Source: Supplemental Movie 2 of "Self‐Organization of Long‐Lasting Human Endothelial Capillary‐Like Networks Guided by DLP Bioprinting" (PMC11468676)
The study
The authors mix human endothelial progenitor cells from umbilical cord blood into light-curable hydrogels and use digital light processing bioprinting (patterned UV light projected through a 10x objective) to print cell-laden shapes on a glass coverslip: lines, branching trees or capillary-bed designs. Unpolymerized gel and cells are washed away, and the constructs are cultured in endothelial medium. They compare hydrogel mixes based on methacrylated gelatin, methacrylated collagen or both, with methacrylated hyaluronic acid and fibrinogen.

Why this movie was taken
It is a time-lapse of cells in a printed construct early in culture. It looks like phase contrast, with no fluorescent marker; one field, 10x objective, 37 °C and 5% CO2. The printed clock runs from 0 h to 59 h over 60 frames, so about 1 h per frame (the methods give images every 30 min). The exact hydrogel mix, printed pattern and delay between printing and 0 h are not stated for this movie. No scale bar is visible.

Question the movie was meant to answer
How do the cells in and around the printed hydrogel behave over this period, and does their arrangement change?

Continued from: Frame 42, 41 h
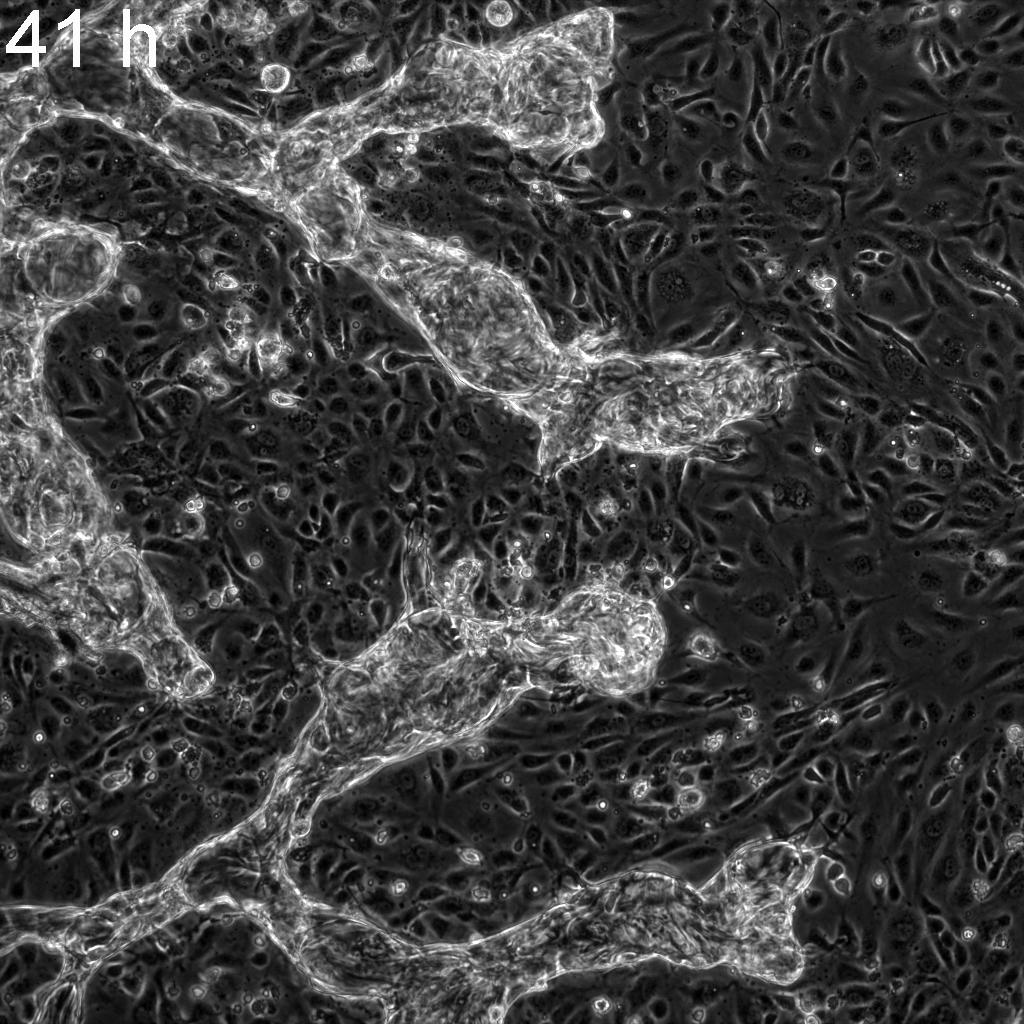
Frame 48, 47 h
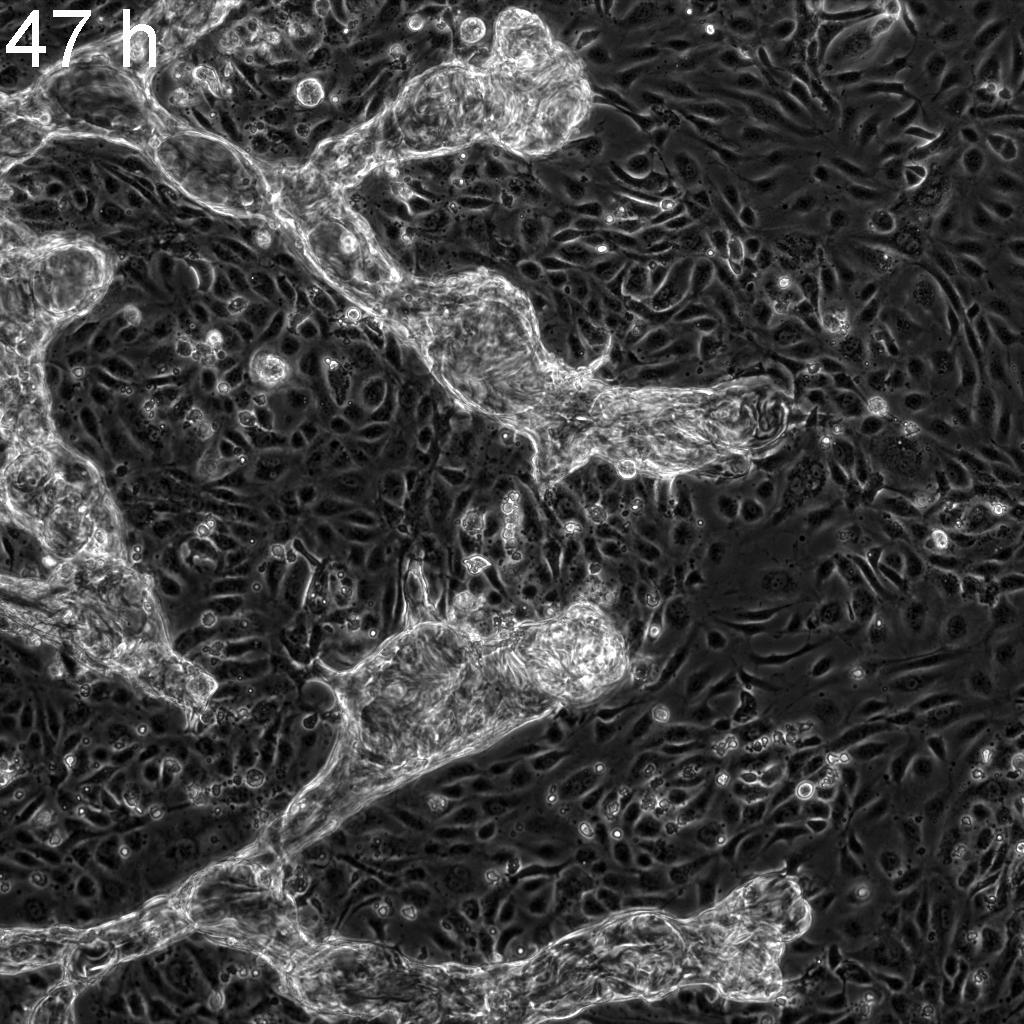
The endothelial cells are still contracting the cords, but the necks are not permanent divisions, which corrects my 41 h reading. The middle cord draws its bulb back toward the body, the neck fills, and the lower border becomes nearly straight by about 45 h. Actomyosin cables or aligned fibres along that border could pull bulb and body together. The opposite flank is drawn into a corner where fine processes run into the sheet, so remaining anchors probably resist the pull while the stem thins.

The uppermost cord keeps its angular tip until about 46 h, then rounds it by 47 h, again suggesting sudden adhesion failure after slow loading. The diagonal cord bulges more sharply, while the fan holds its tip and keeps fine strands along its lower edge, probably adhesions or retraction fibres. A row of rounded cells appears between these cords from about 44 h; they may be dying or caught on a matrix strand. The sheet persists, and no lumens are identifiable.

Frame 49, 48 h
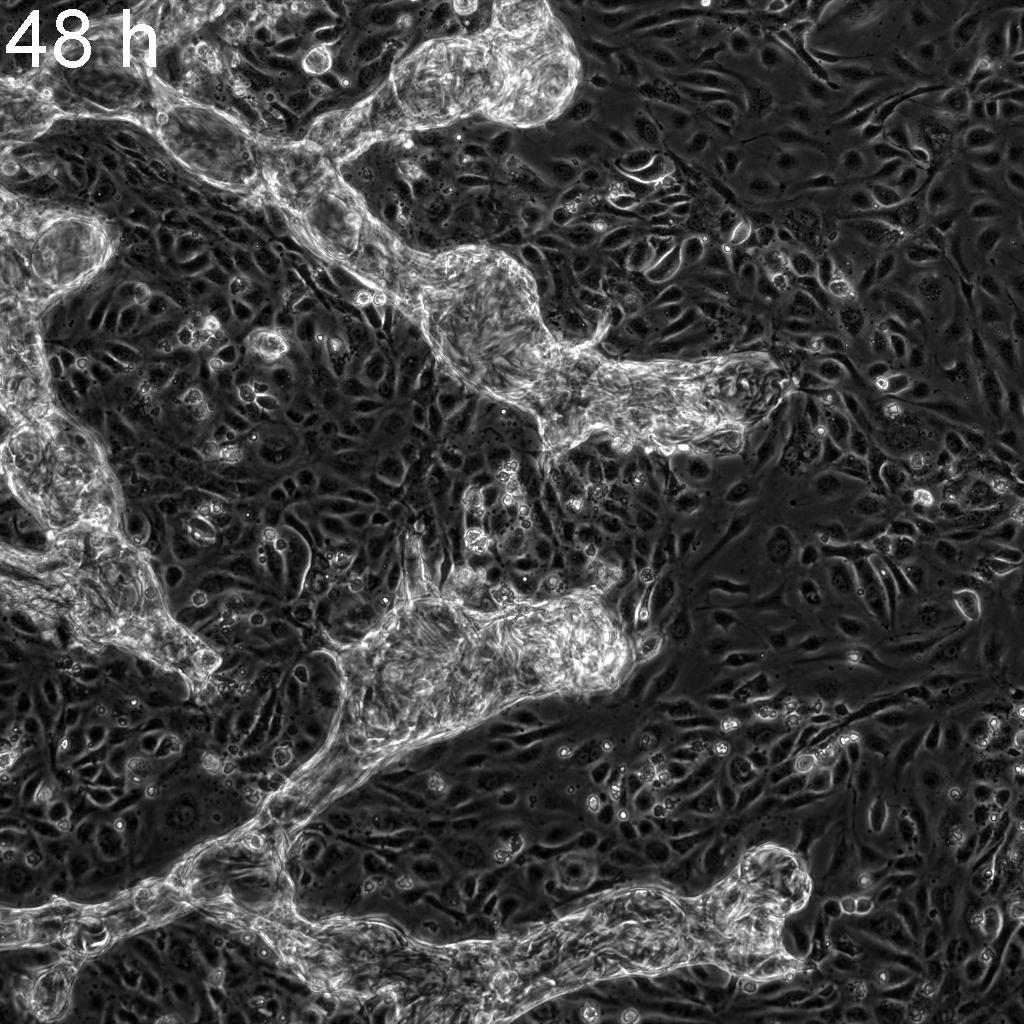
The endothelial cells are still rounding the cords locally, but in this hour they hardly shorten them; the cords and the sheet jump together, so that displacement is the field moving rather than tissue pulling. The middle cord's bulb and body merge further, with a straighter upper border. The drawn-out corner of its stem changes shape but keeps fine processes running into the sheet, as does the upper flank, so both anchors still appear to hold against the actomyosin load.

The lowest cord's tip now forks into a rounded lobe and a drawn-out corner. This suggests that part of the end has relaxed into a ball while the other part stays tethered. The fan keeps its width and length, but the fine strands along its lower edge are less evident.

Beside the diagonal cord, a single rounded cell gives way to a touching rounded pair. This could be a division, but the two are unequal in size and granular debris lies nearby at 47 h, so two dying or loosely attached cells are as likely. No lumens are identifiable.

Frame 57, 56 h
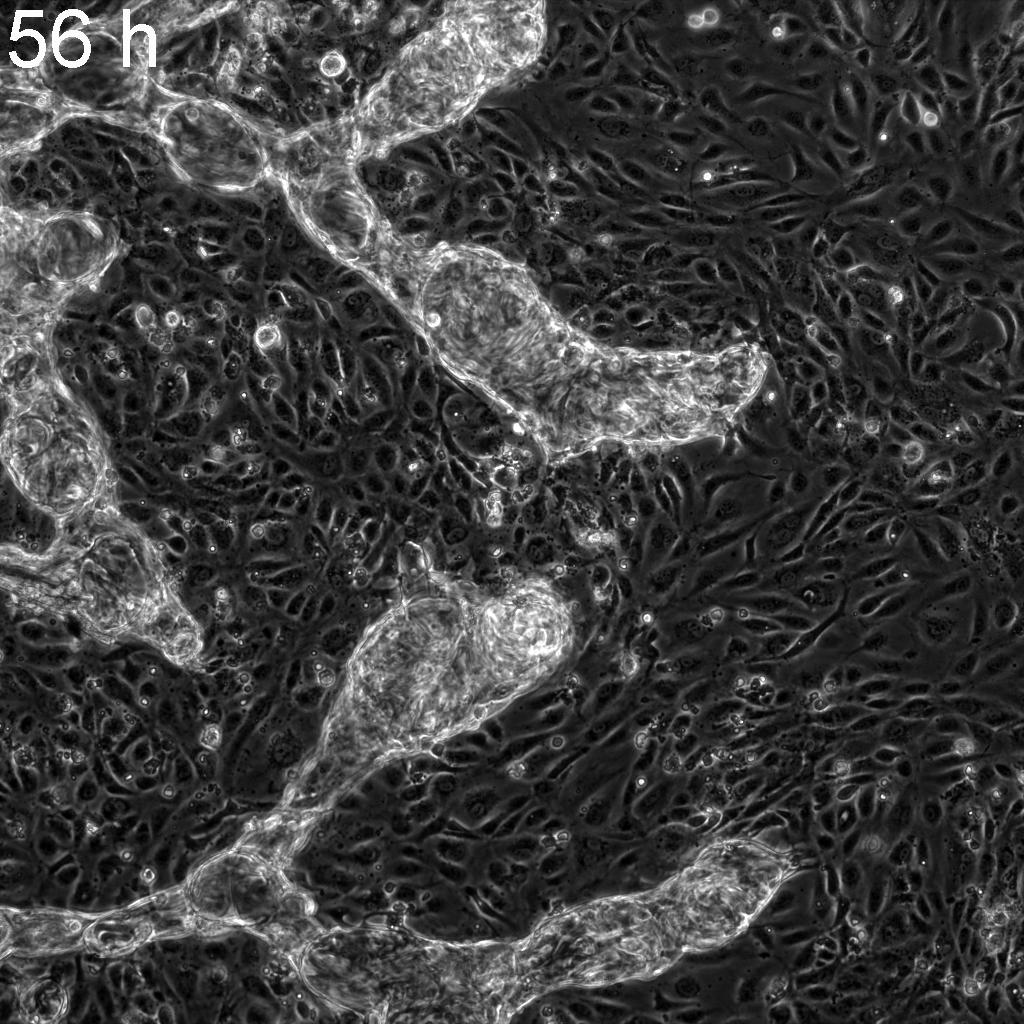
The endothelial cells are rounding the cords into smoother lobes and still shortening them as their remaining side anchors give way. The middle cord keeps its pinned stem corner until about 52 h, then loses it by 55 h, leaving a smooth teardrop body; one spur on its upper flank shortens but survives. Over these eight hours its tip draws back by about two sheet-cell lengths, at least as fast as in the hours before, and the area the cord covers shrinks by roughly a fifth. Its bulb, which I described as merging with the body, rounds up again behind a groove, with cells curving around it. Tension along the border of each lobe probably competes with tension along the cord.

Elsewhere the same pull smooths shape: the fan absorbs its spur and blends into the diagonal bulge, while its lower corner stays tethered. The lowest cord's fork closes over a few hours into a tapered end still bearing fine strands.

Rounded compartments become better defined at cord junctions, but none is identifiable as a lumen. The rounded cells between cords become granular clumps, favouring death over matrix trapping. The sheet persists.

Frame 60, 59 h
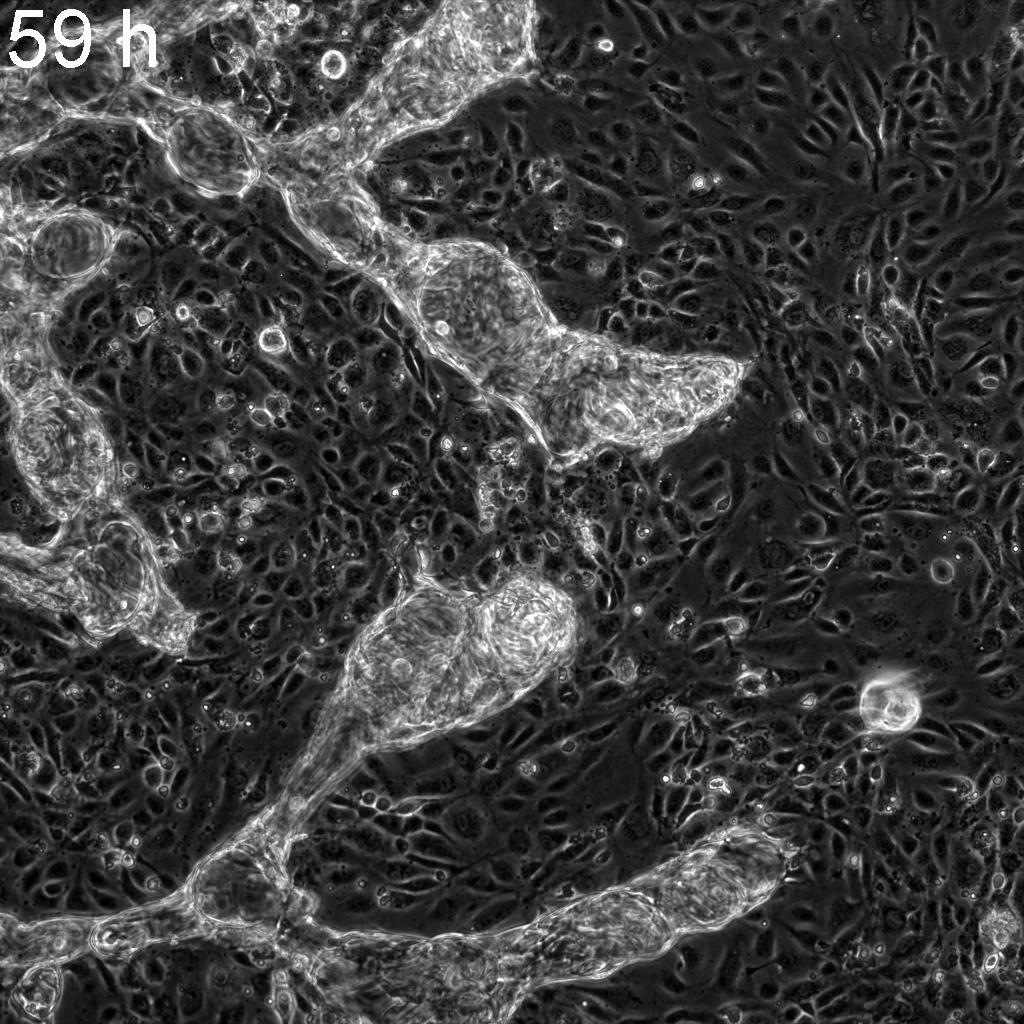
The endothelial cells are still remodelling the cords through uneven anchor failure, clearest in the fan. Its blunt end narrows as the lower border pulls inward, leaving a sharp point at the upper corner by 59 h, probably the last outer attachment under actomyosin load. I had expected smoother lobes, but surviving anchors can still sharpen an end. Flat cells begin to enter the smooth ground left below it within about two hours, mostly too fast for division, though a bare strip remains along the border.

The middle cord's stem slims and its lower border smooths with little further shortening, while its upper spur survives and the groove beside its bulb persists. The lowest cord's tip stays frayed, with a bulge and waist behind it. A rounded compartment in the cord farthest from the open edge gains a clearer rim, but no lumen is identifiable.

The sheet beyond the cords is now visibly more crowded, with over half as many cells again as at 13 h, probably through slow division, though inflow could contribute. A rounded mass appears at different places between hours, so it is probably a loose cell aggregate drifting past. Over 59 h, the cells rebuilt the branching tracts into contracted cords within a persistent sheet.

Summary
Endothelial progenitor cells pull on one another through junctions and on gel and glass through integrins, so the construct's shape depends on actomyosin tension working against its anchors. At 0 h, rounded cells crowd ragged tracts while others lie flat around them. By 7 h, cells have filled most of the open glass, nearest the construct first and too fast for division alone, so mainly by migration. From 7 to 19 h, the tracts lose side branches and gather into cohesive cords as their cells elongate. From 19 to 36 h, the cords gain smooth, concave rims and narrow, then shorten. Bulbs and necks form from about 41 h, some necks later fill, and shortening continues until about 56 h in the middle cord. Tips and corners stay drawn out, then round or recede, probably as anchors fail one by one. By 59 h, thick, lobed cords lie within a persistent flat sheet that has grown more crowded since 13 h, probably by slow division. Contraction probably drives the cords, but gel digestion and partial detachment may contribute. Molecular roles are inferred from other work, since nothing here is labelled.

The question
The movie partly answers it. The arrangement clearly changes: cells spread over the open glass (0 to 7 h), while the construct's loose tracts become cords (19 h), rim-bounded cords (36 h) and lobed, receded cords (47 and 59 h). Main branch connections largely survive, but width, side branches and outer ends do not, so the initial layout is only loosely preserved. Cells outside form and keep a nearly continuous sheet. In the study's other movie a single tract stays broad until about 47 h before narrowing and forming a waist, so compaction recurs but its timing varies. The movie does not show which cells began inside the gel, where the gel remains, or whether contraction, digestion or detachment dominates. It shows no identifiable lumen, so cord formation is supported but vessel formation is not.

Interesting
1. Rounded, rimmed compartments sharpen within cords and at junctions, especially from 47 to 59 h. They could be trapped gel, fluid spaces, packed cell whorls or early lumens. I am confident they appear, but not what they are. Confocal imaging of VE-cadherin, podocalyxin and labelled gel, with dextran perfusion, would separate these.

2. Cord ends hold angular corners for hours, then sometimes round within about an hour (middle cord, 40 to 41 h; uppermost, 46 to 47 h), and a strand held along the diagonal cord springs free at one end between 19 and 20 h. This suggests that anchors fail under load and release stored tension. I am moderately confident. Laser-cutting anchors should reproduce it; blebbistatin should prevent it, while protease inhibitors would test gel weakening.

3. The sheet stays flat beside contracting cords and covers much of the vacated ground. Gel contact may keep cord cells in three dimensions, or the two groups may differ in state. I am confident they coexist, but unsure why. Photoconverting cells in each compartment would reveal exchange, and cell-free gel on a monolayer would test the gel's role.

